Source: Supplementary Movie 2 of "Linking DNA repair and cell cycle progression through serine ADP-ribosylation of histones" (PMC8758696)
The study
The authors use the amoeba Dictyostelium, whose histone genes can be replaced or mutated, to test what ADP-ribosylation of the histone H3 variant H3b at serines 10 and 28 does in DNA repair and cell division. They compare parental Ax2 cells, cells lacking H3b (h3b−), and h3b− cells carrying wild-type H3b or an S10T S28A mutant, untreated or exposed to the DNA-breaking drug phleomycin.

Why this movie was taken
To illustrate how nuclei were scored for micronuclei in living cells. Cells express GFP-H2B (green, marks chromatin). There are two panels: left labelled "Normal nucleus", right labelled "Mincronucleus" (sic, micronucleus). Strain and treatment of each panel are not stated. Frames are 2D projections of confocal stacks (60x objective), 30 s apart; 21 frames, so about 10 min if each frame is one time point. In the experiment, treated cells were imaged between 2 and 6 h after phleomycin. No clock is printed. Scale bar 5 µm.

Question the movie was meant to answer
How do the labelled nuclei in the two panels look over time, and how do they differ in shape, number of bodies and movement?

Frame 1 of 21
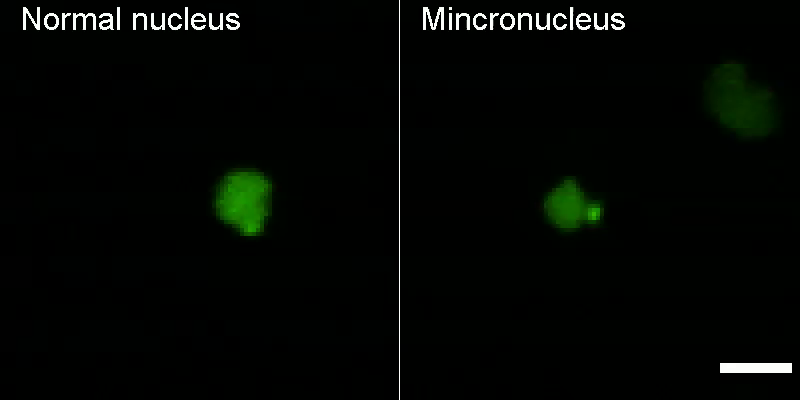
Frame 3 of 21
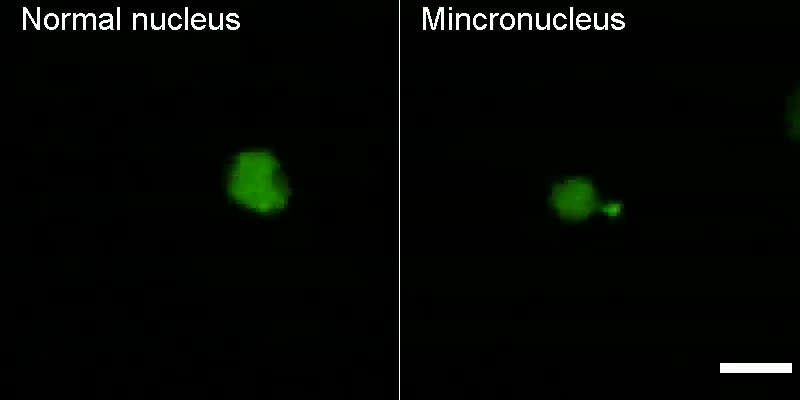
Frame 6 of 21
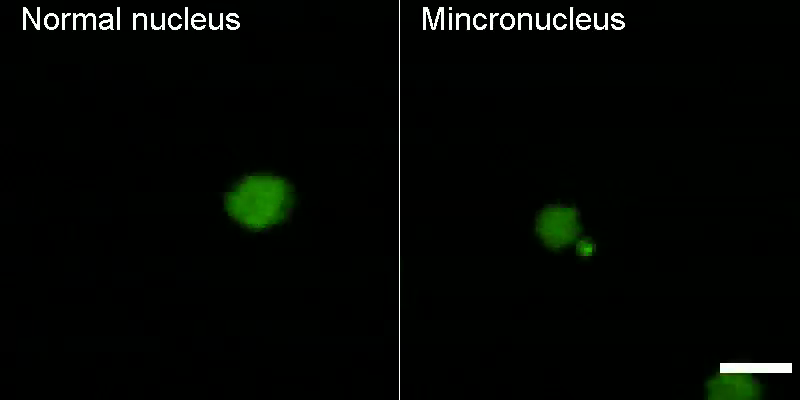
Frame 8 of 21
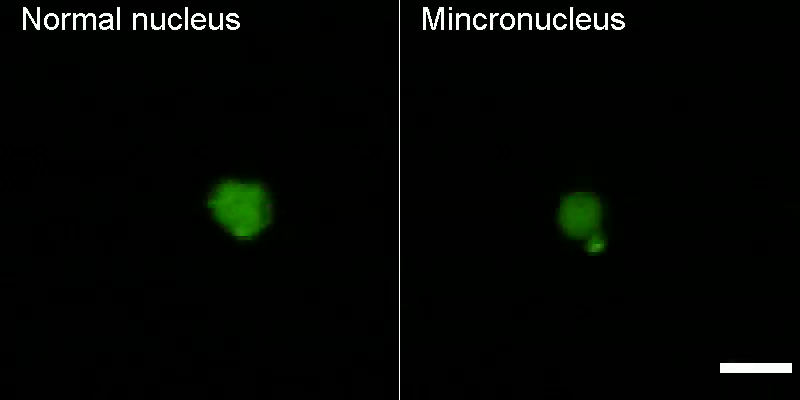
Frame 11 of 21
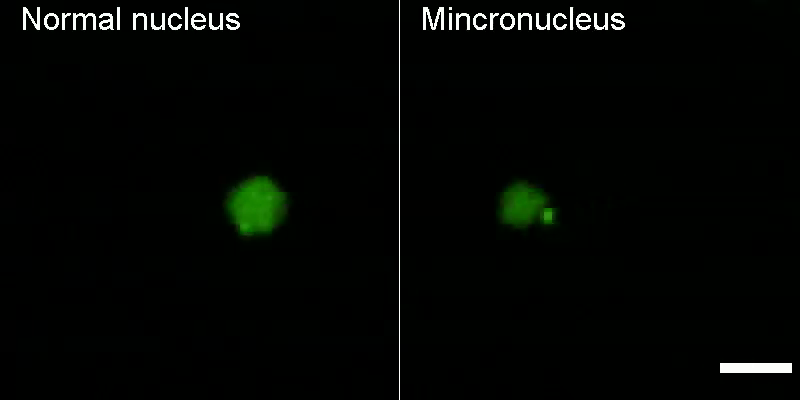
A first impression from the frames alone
Body always on one side of its nucleus and close to its surface. Seen: read by eye, the body covers only about 120-130 degrees of the nuclear edge in 21 frames and never enters the opposite half. Centre distance stays about 2-2.8 µm, so it is near contact most of the time, through turns, a reversal and frames where it leads. Inference: a free particle in streaming cytoplasm should sometimes orbit or drift off. The loose sector fits a body and nucleus that share one attachment site, such as the nucleus-bound centrosome and its microtubules, or continuous outer envelope/ER membrane. Persistent drift of the nucleus away from that side is the main alternative, and 21 correlated frames are few.

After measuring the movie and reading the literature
Stray chromatin body stays beside its nucleus
In one crawling amoeba, a small body of stray chromatin stayed against one side of the main nucleus in all 21 images over about ten minutes, but this single flattened track cannot show whether it is tied there or simply sits there.

What could not be tested comes first: this is one body in one cell, without a centrosome, microtubule or membrane marker, so no attachment can be shown.

The pattern itself is real. In 21 of 21 frames a bright chromatin body lies beside the nucleus, within a 122° arc facing right and below. There is no gap at half nuclear brightness in 12 frames, and the widest gap is 0.64 µm. The nucleus meanwhile covers about 23 µm in steps but ends only 4.7 µm leftwards, and the body goes with it.

The sector is weaker evidence than it looks. The body swings 32° per frame, and freely diffusing simulated bodies keep to such an arc about one time in seven. Swings do tend to be undone, and spread hardly grows with time (p about 0.03-0.04, chosen afterwards, weaker if angle error is large). The preferred side also drifts by about 45°.

The simplest account is that the body sits in crowded space against an eccentric nucleus, kept to one side by slow polarity and flattening. Faint cytoplasm lies mostly to the right, and the body is on that side in 17 of 21 frames. But this account failed its sharper tests. Body and cytoplasm directions share only a slow drift; once detrended they are unrelated (r = 0.04). The body does not trail single moves, and leads in 37-50% of the short windows, though in only 8% of eight-frame windows. I therefore give it about 50%.

A visible chromatin stalk is not supported. After allowing for the blur of both bodies, only 1 of 21 frames shows clear extra signal between them, though the measure recovers synthetic bridges. A thin or unlabelled link is still possible. Stalks are known in human tumour cells (PMC3206950). The nearest known Dictyostelium geometry is the centrosome, close behind the nucleus and able to shift sideways within seconds (PMC9179490).

In the companion movie one bead from a breaking anaphase bridge stays 1.8-3.9 µm from a daughter nucleus for 8 frames. That suggests an origin, but it is not a second interphase case.

The paper counts micronuclei and shows one touching its nucleus in Fig. 6b, with no analysis of position. What is left as new is a short angular track of one body. The observation stands; the shared-attachment reading remains undecided. Longer 3D tracks of many cells with centrosome and envelope markers would be needed.

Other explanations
A. Shared attachment site, such as nucleus-bound centrosome with microtubules, or continuous envelope/ER (about 25%). For: against or within 0.64 µm of the nucleus in 21 of 21 frames; weak restoring tendency; Dictyostelium centrosomes sit close behind the nucleus and move to its side within seconds. Against: no marker; preferred side drifts about 45°; the secondary nuclear corner does not give a clearly tighter frame (R 0.68 relative to body, 0.65 in lab). Untested here. 
B. Visible chromatin stalk (about 10%). Tested: signal between the bodies minus the summed blur of both. Clear excess in 1 of 21 frames (frame 3, +25 grey levels); two more are +1 and +3; median -6. The same measure found synthetic bridges (+12 for a dim bridge, -1 for none). A stable bright stalk is unlikely; the median below zero shows the blur model overcorrects, and a thin stalk or DNA without H2B is not excluded. 
C. Freely orbiting body (about 15%): arc not excluded (12-15%), spread disfavours it at p about 0.04. 
D. Projection, agar flattening and selection of a representative clip: contribute whichever cause holds; passage over the nucleus would be hard to see. 
E. Segmentation or repeated frames: rejected.

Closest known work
Nearest opened: PMC9179490, Dictyostelium centrosome close to and mostly behind the nucleus, with side relocation within seconds. Same: geometry and cell type. Differs: no micronuclei, directed migration. 
PMC3206950 (opened): human tumour cells, micronuclei/buds joined to the nucleus by a chromatin stalk, live. Same: body kept by the nucleus; differs: cells, proven stalk, no angular track. 
PMC13510849 (opened): review; centrosome anchored to nucleus and centromere cluster; no micronucleus passage found. 
PMC8469108 (opened): Dictyostelium unequal segregation with labelled histone; passages found do not follow a small body in interphase. 
PMC7502055 (opened): HeLa H2B-GFP micronuclei followed for 96 h; the passage returned is methods for fate, not position. 
PMC9968706 (not opened): similar fate study. 
Left as new: a 21-frame angular track of one Dictyostelium micronucleus. Ten searches of open titles and abstracts cannot prove absence.

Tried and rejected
First segmentation failed and was replaced. Peak listing in Movie 1 was filled by label text and redone. Trailing over single moves: not found. Body angle following the cytoplasm direction: not found after detrending. Stalk from extra signal: my first comparison ignored the body's own blur; with blur included only frame 3 shows it. Nuclear corner as rotation landmark: too weak. Uniform independent angles give P near 0 but ignore frame correlation; not used.

